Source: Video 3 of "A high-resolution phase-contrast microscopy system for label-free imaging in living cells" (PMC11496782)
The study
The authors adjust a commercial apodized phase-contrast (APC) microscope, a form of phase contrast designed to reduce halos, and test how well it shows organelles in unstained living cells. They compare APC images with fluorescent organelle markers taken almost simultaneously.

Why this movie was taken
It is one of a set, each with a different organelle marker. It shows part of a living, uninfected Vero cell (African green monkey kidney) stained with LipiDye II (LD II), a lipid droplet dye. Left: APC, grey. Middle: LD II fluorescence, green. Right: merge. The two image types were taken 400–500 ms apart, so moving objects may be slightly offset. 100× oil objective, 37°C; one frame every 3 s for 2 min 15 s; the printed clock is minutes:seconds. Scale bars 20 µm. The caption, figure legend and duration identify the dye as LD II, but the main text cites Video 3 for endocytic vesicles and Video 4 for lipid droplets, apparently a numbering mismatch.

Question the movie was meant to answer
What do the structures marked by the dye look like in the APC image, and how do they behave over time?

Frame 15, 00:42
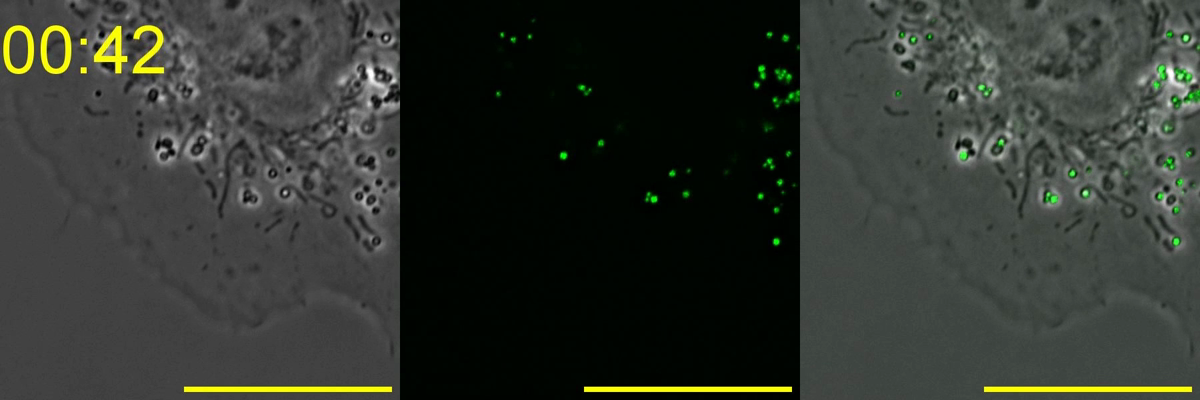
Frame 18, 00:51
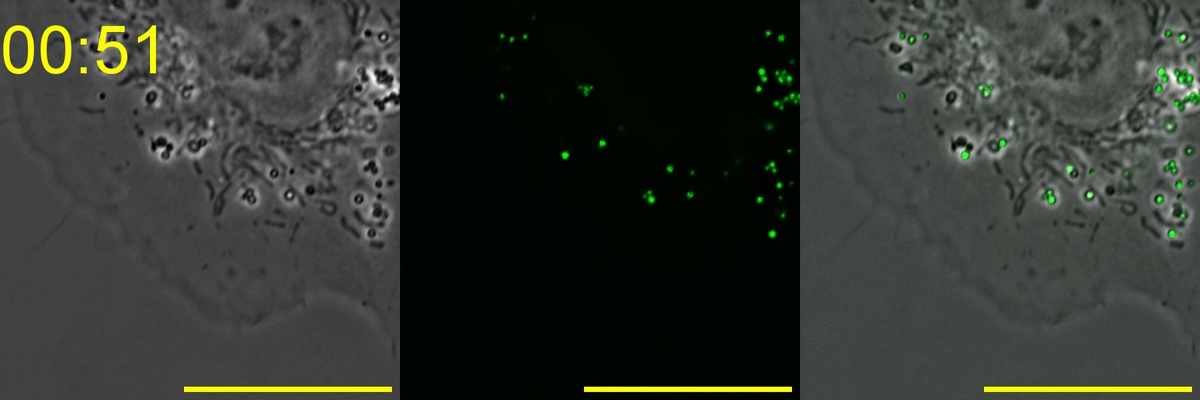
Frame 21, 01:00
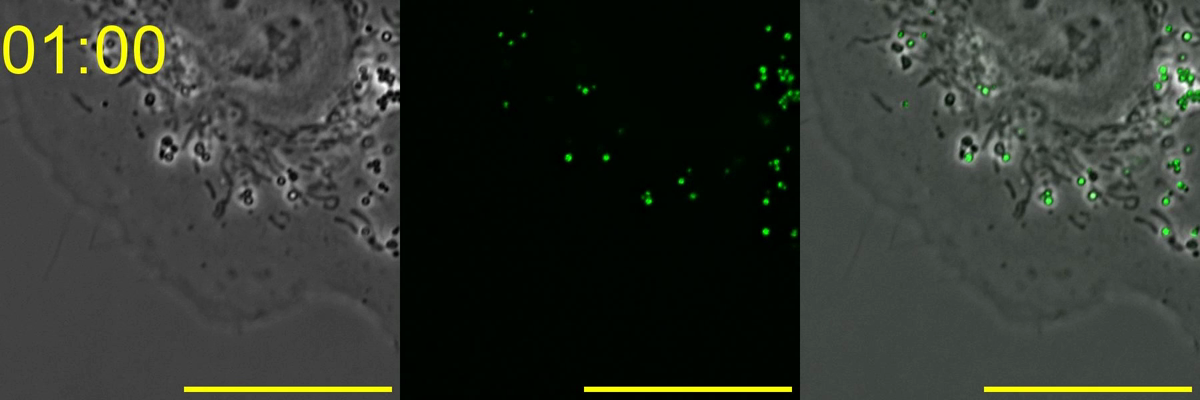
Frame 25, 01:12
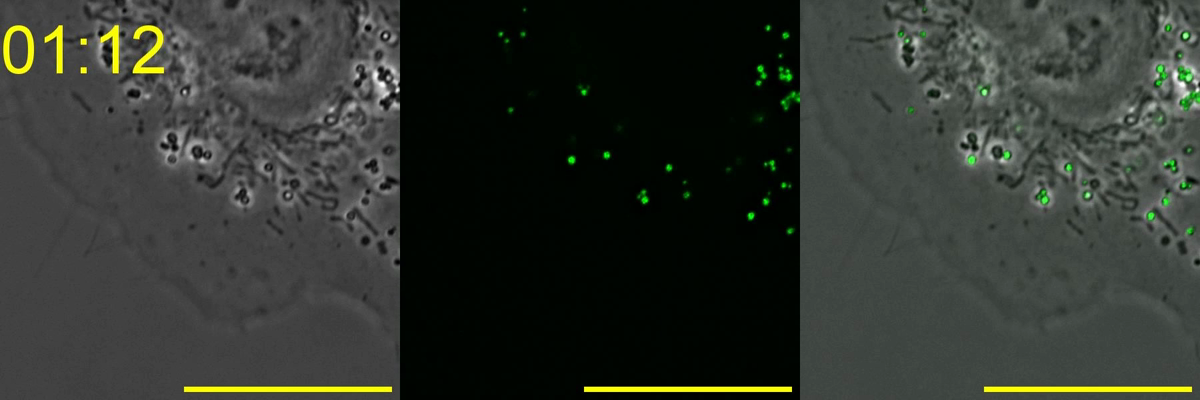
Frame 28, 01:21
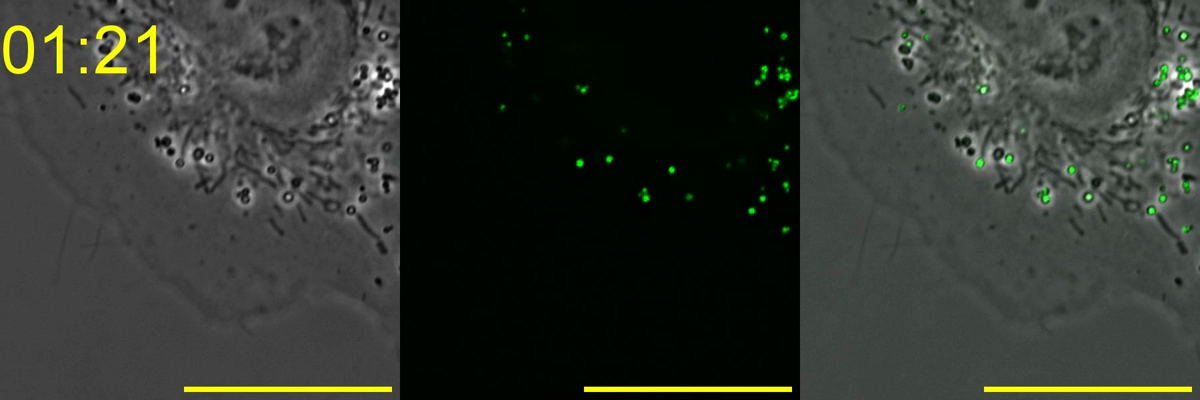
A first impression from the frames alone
A tiny dim LD II speck leaves its droplet, joins an unlabelled dark granule, then can no longer be seen. Seen: a small, dim LD II speck starts close beside the droplet below the nucleus and drifts away, reaching roughly 2-2.5 µm by frame 19. Around frame 20 it is displaced toward the arriving dark granule, lies next to it in frames 21-25, and is not evident by frames 26-28. The notes do not describe it. Established: late endosomes and lysosomes can contact or take up small lipid droplets. Inference: the speck may be a small droplet captured by an endosome or lysosome. Leaving focus, or hiding behind the bright neighbouring droplet, is at least as likely for the disappearance.

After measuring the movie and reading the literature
Small fat droplet meets granule, then blurs out
In one event, a tiny fat droplet sits beside a dark granule for about 15 seconds, then is seen apart from it, blurred and dim, and disappears, most likely by leaving focus rather than being swallowed.

What decides between capture and loss of focus was not recorded: there is no z-stack at this event, no lysosome marker in this movie, and frames are 3 s apart. This is one event in one cell.

Seen: a dim LipiDye II speck is present in all of frames 1-26 and has its own crisp black phase dot, about 0.4 µm wide. A related phase-contrast study found that droplets below about 0.45 µm appear as white or black dots, so a small lipid droplet is the best reading. It did not come off the bright droplet in this movie; they are already 1.2 µm apart in frame 1, and part to about 2 µm by frames 18-19.

In frames 20-25 a dark granule without the dye lies beside it, about 1 µm centre to centre where they can be separated. Whether they move together is unsettled: step correlation is 0.75 with phase positions but 0.51, not significant, with dye positions. The granule is probably a lysosome by analogy, since 88% of 32 similar blob-frames in the LysoTracker movie are positive.

At frame 26 the granule is 1.67 µm away, with background-level phase signal between the two. The phase dot, fading since frame 23-24, is now wider (0.43 to 0.60 µm), and the dye peak falls from 67 to 27. Dot and dye are not seen from frame 27. Blurring while apart from the granule favours leaving focus, as in the paper's droplet z-series. The granule gains no dye to frame 34. Half of the dim specks (8 of 16) fade below 55% of their median at some point before their track ends.

Against this reading: the speck never returns in 20 frames; its dye image does not clearly widen; its earlier dips at frames 5 and 10 kept a sharp phase dot, and the frame 5 dip was shared by other specks, so they are a weak comparison. Also, at frames 27-28 the granule is back within 1.1 and 0.9 µm of the speck's last phase position. Rapid capture is therefore unlikely but not excluded.

In Video 2 a LysoTracker-positive granule arrives beside three unlabelled rings and stays for 12 frames with none lost; this is one further visit, not a rate. The paper passages and figures examined do not mention the event. Droplet contacts in label-free imaging and lysosomal droplet uptake are known. Fast z-stacks with a lysosome marker would settle it.

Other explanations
1. Capture by the granule, about 13%. For: proximity in f20-25; at f27-28 the granule is back within 1.1 and 0.9 µm of the speck's last APC position, the same as the earlier contact distance; the speck never returns; granule area 66-75 px in f27-30. Against: speck and granule are apart when it blurs and fades; LD II never rises in the granule; area was already 63-64 px at f18 and f26 when separate; needs dye loss within one or two 3 s frames.
2. Hidden behind or merged with a neighbouring droplet, about 8%. Against: at f26 it is resolved from both, and their peaks hardly change at f27 (205 to 213, 133 to 138). A tiny addition would be missed.
3. Fast lateral move, about 5%. Against: it widened and dimmed in place, and no new peak appears within about 5 µm.
4. Real shrinkage, bleaching, or clipping by compression or display, about 4%. JPEG, deconvolution and contrast adjustment could hide residual light; APC is lost too, and neighbours are stable.

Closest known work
Nearest opened: PMC12914761. Same: label-free apodized phase contrast; droplets below about 450 nm appear as white or black dots, ring look depends on focus; label-free contacts of droplets with other organelles (Fig. 8F). Different: HeLa with oleic acid; no droplet vanishing beside a granule in the passages read. Left as new: only this single event, with cause unproven.
PMC6987131 (opened): label-free tomography; brief droplet-mitochondrion collisions and lysosome contacts; different organelle pair.
PMC11764314 (review, opened): animal microlipophagy, citing Schulze et al. 2020, whose paper could not be read. Same idea as the capture rival.
PMC12642657 (opened), PMC11124685 (abstract only): hepatocyte droplet-lysosome catabolism. PMC10582609 (abstract only): reversible droplet-mitochondria contacts.

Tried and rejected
Birth from the bright droplet: rejected for this movie (separate in frame 1). Co-movement or towing: not robust, r = 0.75 with APC positions but 0.51 with LD II positions; no longer claimed. A 1.4 µm eye estimate of the f26 distance, read from a rescaled picture, was wrong and is dropped; segmentation gives 1.67 µm. Frame 5 and 10 dips as a local focus control: weakened, since f5 is shared by other specks. LD II widening at f26: not distinguishable. APC widths at f4, f21 and f22 are invalid because the dot merges with neighbours. LD II transfer to the granule: none to f34. Granule enlargement: inconclusive. Other dim tracks as further vanishing cases: of five track ends viewed, those were linking or threshold failures or gradual blurring; the rest were not checked by eye. Dot size as identity: small dark dots in Video 2 are 43% LysoTracker-positive, so size does not identify them.

